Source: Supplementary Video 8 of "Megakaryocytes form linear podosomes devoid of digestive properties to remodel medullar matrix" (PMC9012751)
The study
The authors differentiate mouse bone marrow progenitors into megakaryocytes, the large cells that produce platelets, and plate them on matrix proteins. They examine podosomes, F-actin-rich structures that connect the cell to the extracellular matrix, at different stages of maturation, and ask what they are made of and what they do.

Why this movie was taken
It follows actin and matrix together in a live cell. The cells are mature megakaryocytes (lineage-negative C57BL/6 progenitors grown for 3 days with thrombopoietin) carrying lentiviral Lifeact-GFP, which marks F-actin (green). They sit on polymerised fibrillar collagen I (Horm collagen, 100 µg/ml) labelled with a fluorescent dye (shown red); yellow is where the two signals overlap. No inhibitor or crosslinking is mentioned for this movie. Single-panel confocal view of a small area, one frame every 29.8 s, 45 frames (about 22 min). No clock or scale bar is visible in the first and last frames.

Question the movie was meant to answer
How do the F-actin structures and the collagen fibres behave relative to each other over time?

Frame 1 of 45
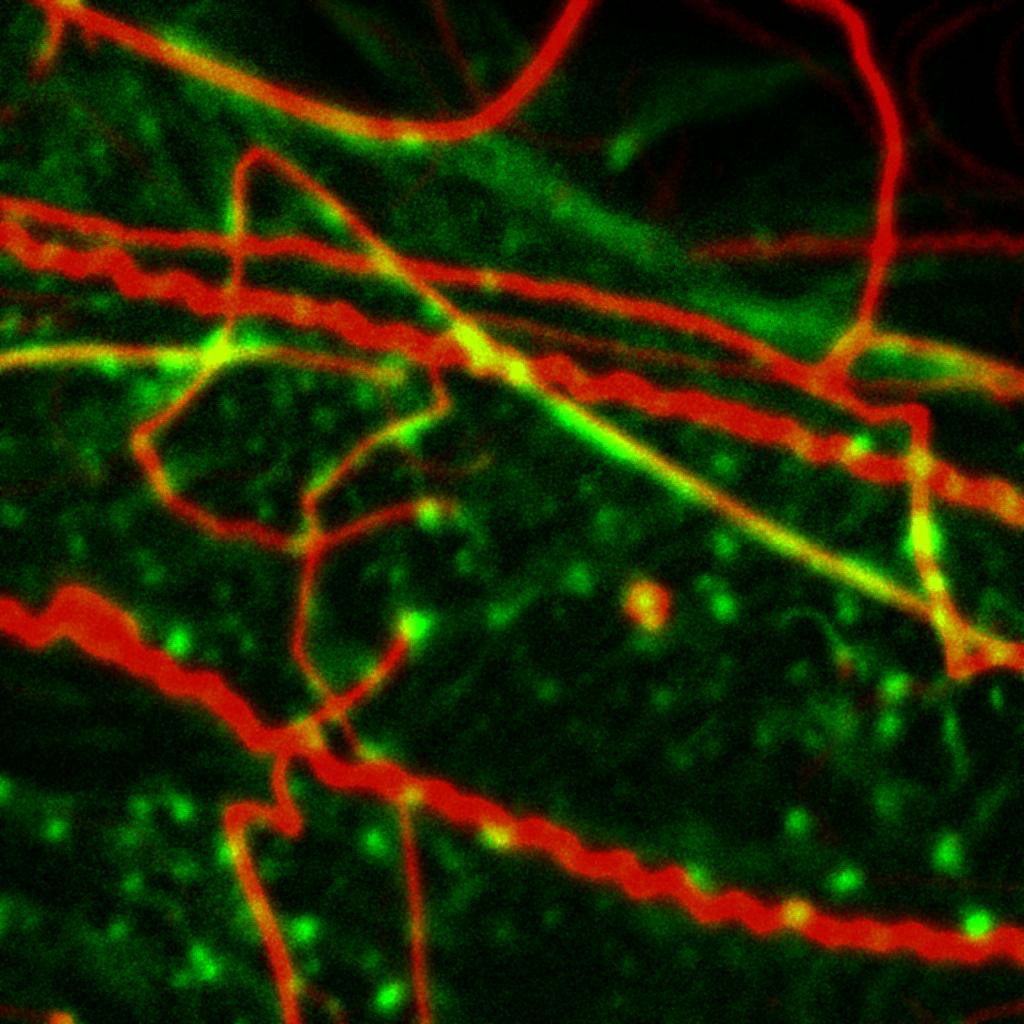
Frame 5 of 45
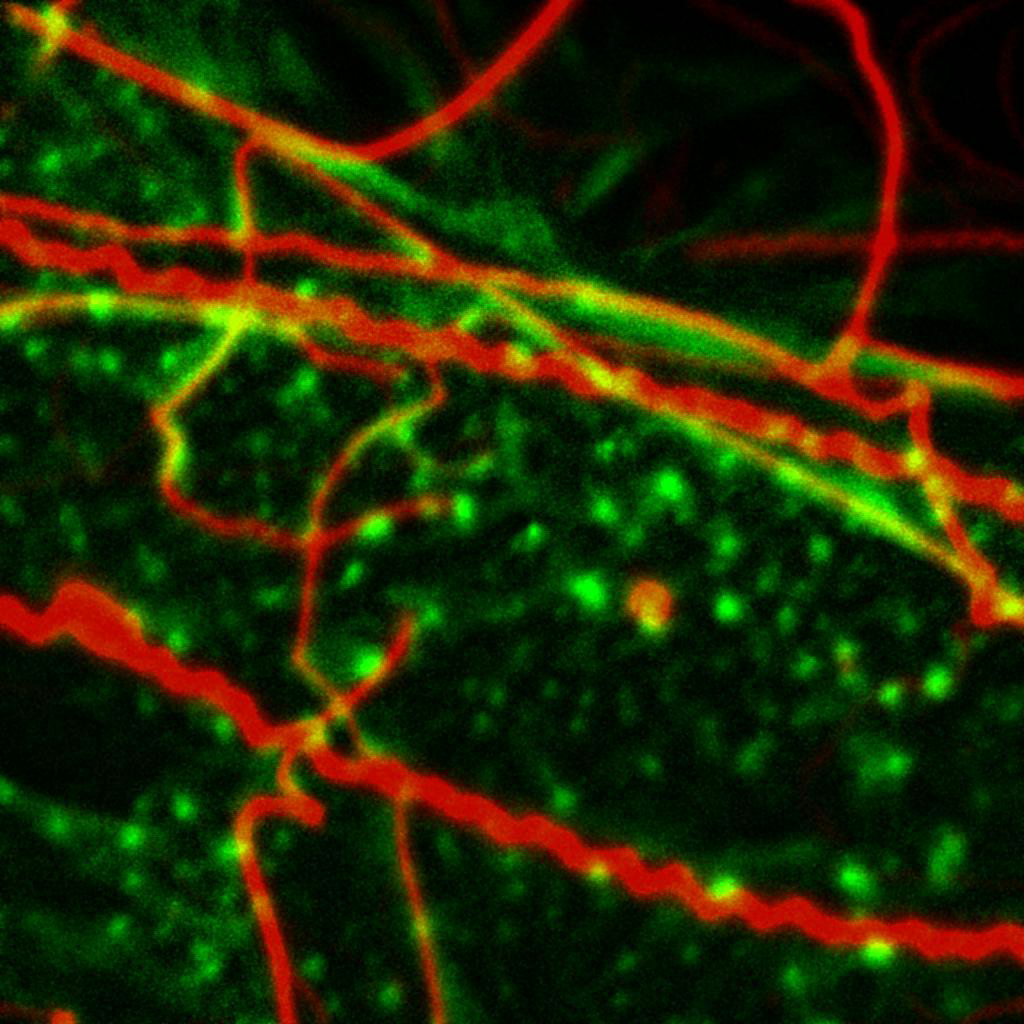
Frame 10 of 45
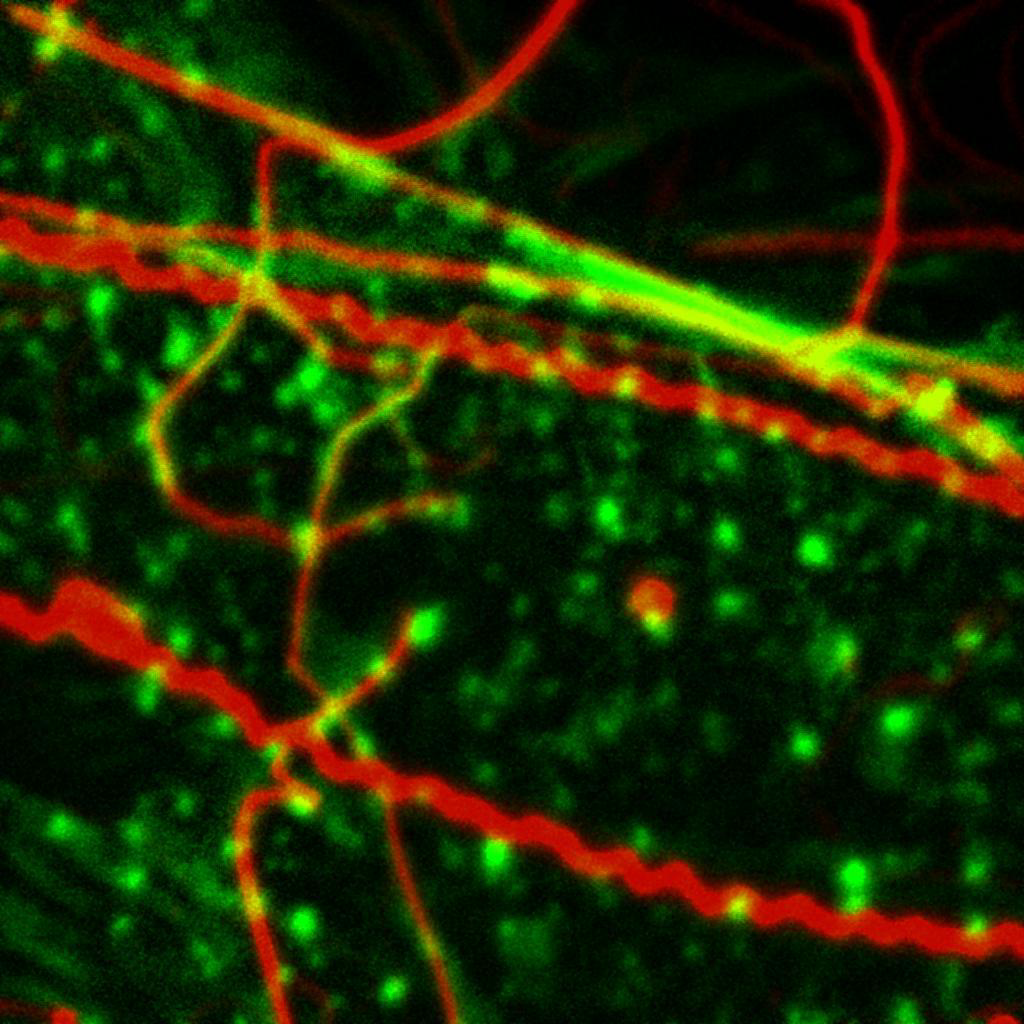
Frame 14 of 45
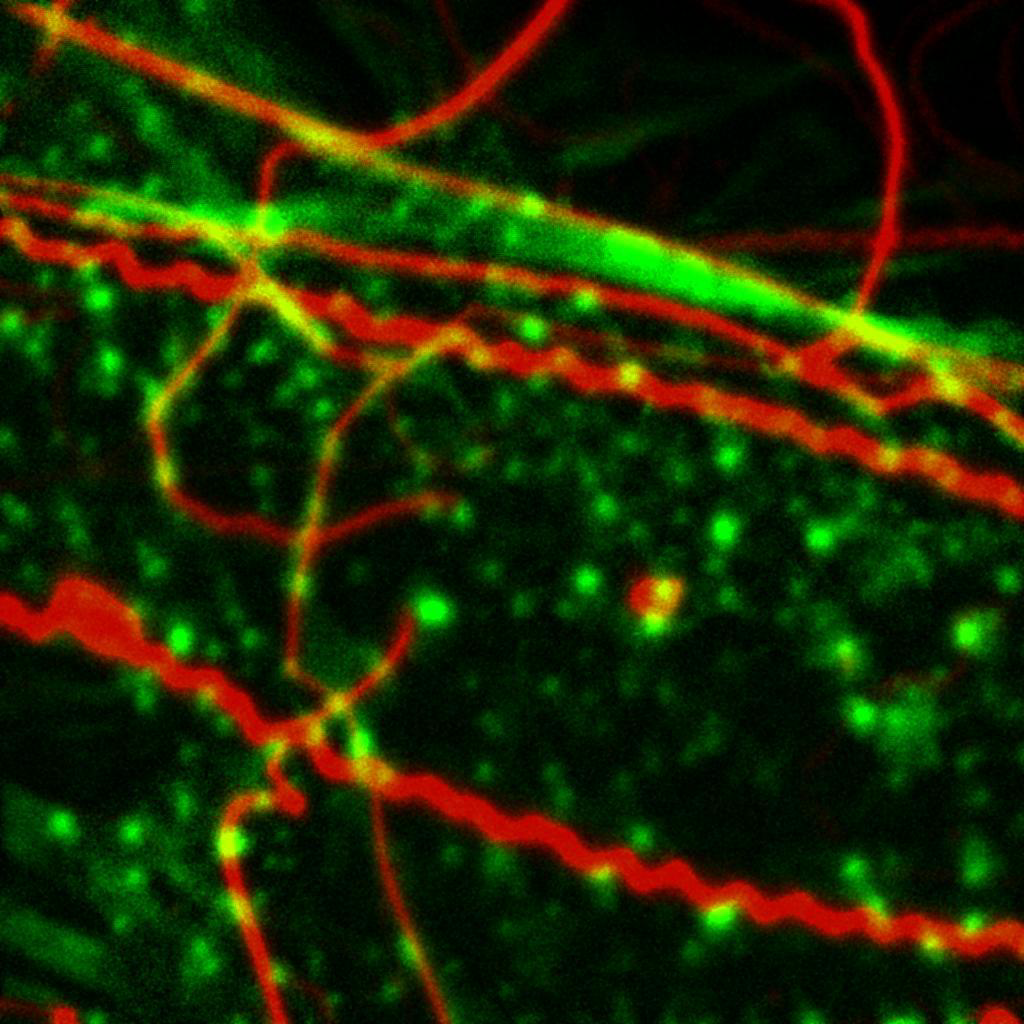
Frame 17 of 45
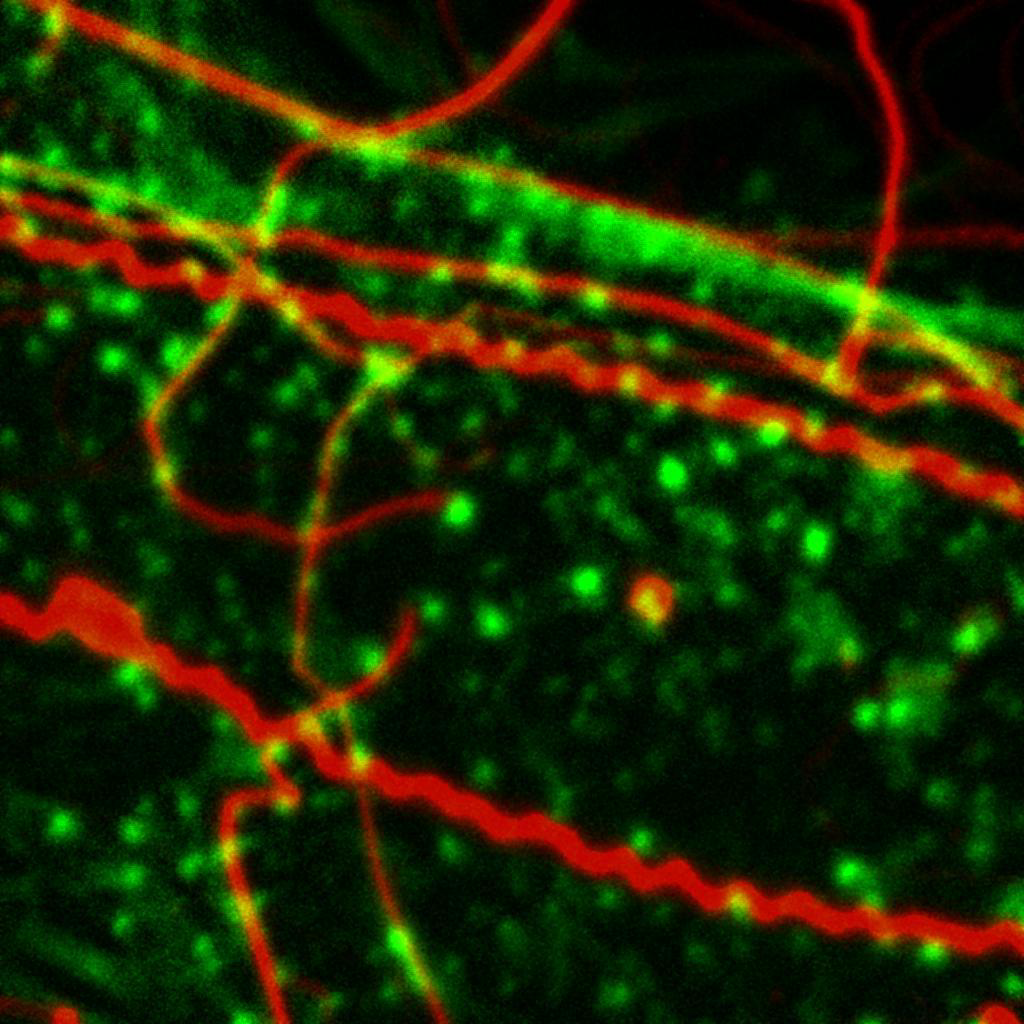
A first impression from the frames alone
The swept fibre changes from straight to bowed and its hook rounds off, so part of the outward sweep could be release of stored tension. Seen: the fibre starts ruler-straight with a sharp hook at one end and a straight connector near its far junction. As it moves outward, the connector folds into the later loop, the hook opens into a round shoulder and the fibre bows into an arch. The travel slows toward the end. Inference: these changes could mean that a fibre held taut inside the cell was let go and relaxed. Outward pulling by a linear podosome or pushing by an actin band could also bow it. The distinction matters because relaxation would mean the outward displacement is not a direct readout of outward traction, which weakens the earlier preference for it. Outward transport would itself be unusual, since cells are generally described as reeling collagen inward.

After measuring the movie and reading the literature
Collagen fibre looks carried, not simply let go
In one platelet-forming cell, one thin collagen fibre swings outward and bows as described, but it speeds up before it slows, bends past straight and later comes partly back with the cell's actin edge, so simple release of a taut fibre does not fit, although nobody cut or drugged it to prove what moves it.

No one cut the fibre, removed the cell or blocked myosin in this recording, so what moves the fibre is inferred. The evidence is one fibre in one cell.

The first reader proposed that a collagen fibre held taut inside a megakaryocyte was let go and relaxed outward. The shape changes are there: outward sweep, folding connector, rounding hook, final arch, far larger than drift. One detail is wrong: frame 1 is bowed inward by about 13 px, straight by frames 2-3, and bowed outward by frame 10.

A fibre released at the start should move fastest first. Here the first four steps are steady at 15-19 px. Bridging the stretch where it passes behind brighter fibres, speed rises from 17.2 to 23.1 px per frame and then falls to 8.9. The rise holds in 32 of 32 positions along the fibre, where exponential release predicts a fall to about 0.6 of the early speed. These positions share one fibre and are not 32 events. Nearer the hook, steps in frames 5-9 were slower, 7-15 px. Early length, read by hand, is constant to about 0.5%. The bow goes past straight, and the fibre finally moves back inward beside the retreating actin band.

Seen directly: the actin-lined fibre moves outward while the edge band and border fibre move inward; they meet, then travel together. Contraction followed by carriage with the edge is the simplest reading, about 70%. Fixed cells in the paper show less collagen remodelling without myosin IIA, which is compatible but not a test of this event.

Several results count against it. Fibre and edge are weakly coupled frame to frame (r=0.20); their shared rise and fall inflates the level correlation; actin brightness does not predict position. Only about 10% of the sweep is reversed. Of four inward slips, the band edge moved outward in two, was nearly still in one and moved inward in one, so elastic loading is only suggested. A faint fibre separates from the far junction at frames 5-6, just before the fast phase, so release of that restraint may help. I leave about 20% for a substantial passive share.

The source already reports this fibre as moved by a linear podosome and shows these states in Fig 5b. Fibre stretch and recoil is known in other cells. What is left is a time course for one fibre: it argues against simple release and is not a new phenomenon.

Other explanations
R1 Release of stored tension gives a substantial share (about 20%). For: frame 1 inward bow of ~13 px lost within 30-60 s; deceleration late; connector folds; and a faint fibre attached to the far junction separates at frames 5-6, just before the fast phase, so loss of that restraint could itself cause the speeding up. Against: release already at frame 1 predicts slowing (0.57-0.60) but 1.34 was measured in 32 of 32 columns; bow goes past straight unless the rest shape is an arch; partial inward return. Tension stored below ~0.5% strain is not excluded.
R2 Pushing by the edge alone. For: in frames 10-20 actin lies inside an outward-bowed fibre. Against: in frames 1-6 the band is separate and retreating. It may contribute after frame 9; push and pull cannot be told apart.
R3 Pull from outside the right edge of view (5-10%). For: the far junction moves right and outward. Against: late return follows the local band. Not excluded.
R4 Drift or display artefact (<2%): static fibres do not jump with it.

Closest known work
Nearest opened: PMC9012751 (source): same movie, fibre moved by a linear podosome. Left as new: only the time course (steady, faster, slow, ~10% inward return) and the change of bow in this one fibre. PMC6414652 (opened, passages): cells stretch fibre matrices, store elastic energy, sudden recoil on adhesion failure; same idea as the proposed release, but other cells, synthetic 3D matrix and an abrupt event. PMC12364889 (opened, passages): review restating traction by megakaryocyte linear podosomes. Not opened, abstract or title only: PMC2764386 (protrusive fibroblast force on collagen), PMC10709148 (invadosomes at bent fibrils). Searches in checks returned nothing closer.

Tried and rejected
A paired test of early versus frames 5-9 speed in the same columns gave 0 usable columns and was replaced by bridging the crossing. Three-column exponential fits (AIC 91 vs 68 at x=650, 75 vs 54-56 at 550, 57 vs 51-52 at 750, the last close) had few early points and are superseded. Band intensity as a predictor of fibre position failed. The thresholded green edge was unreliable before frame 9. Blob drift correction was noisy; the faint right-hand patch could not be registered. Tracking was guided by hand-read start positions. Contour length after frame 6 was abandoned.

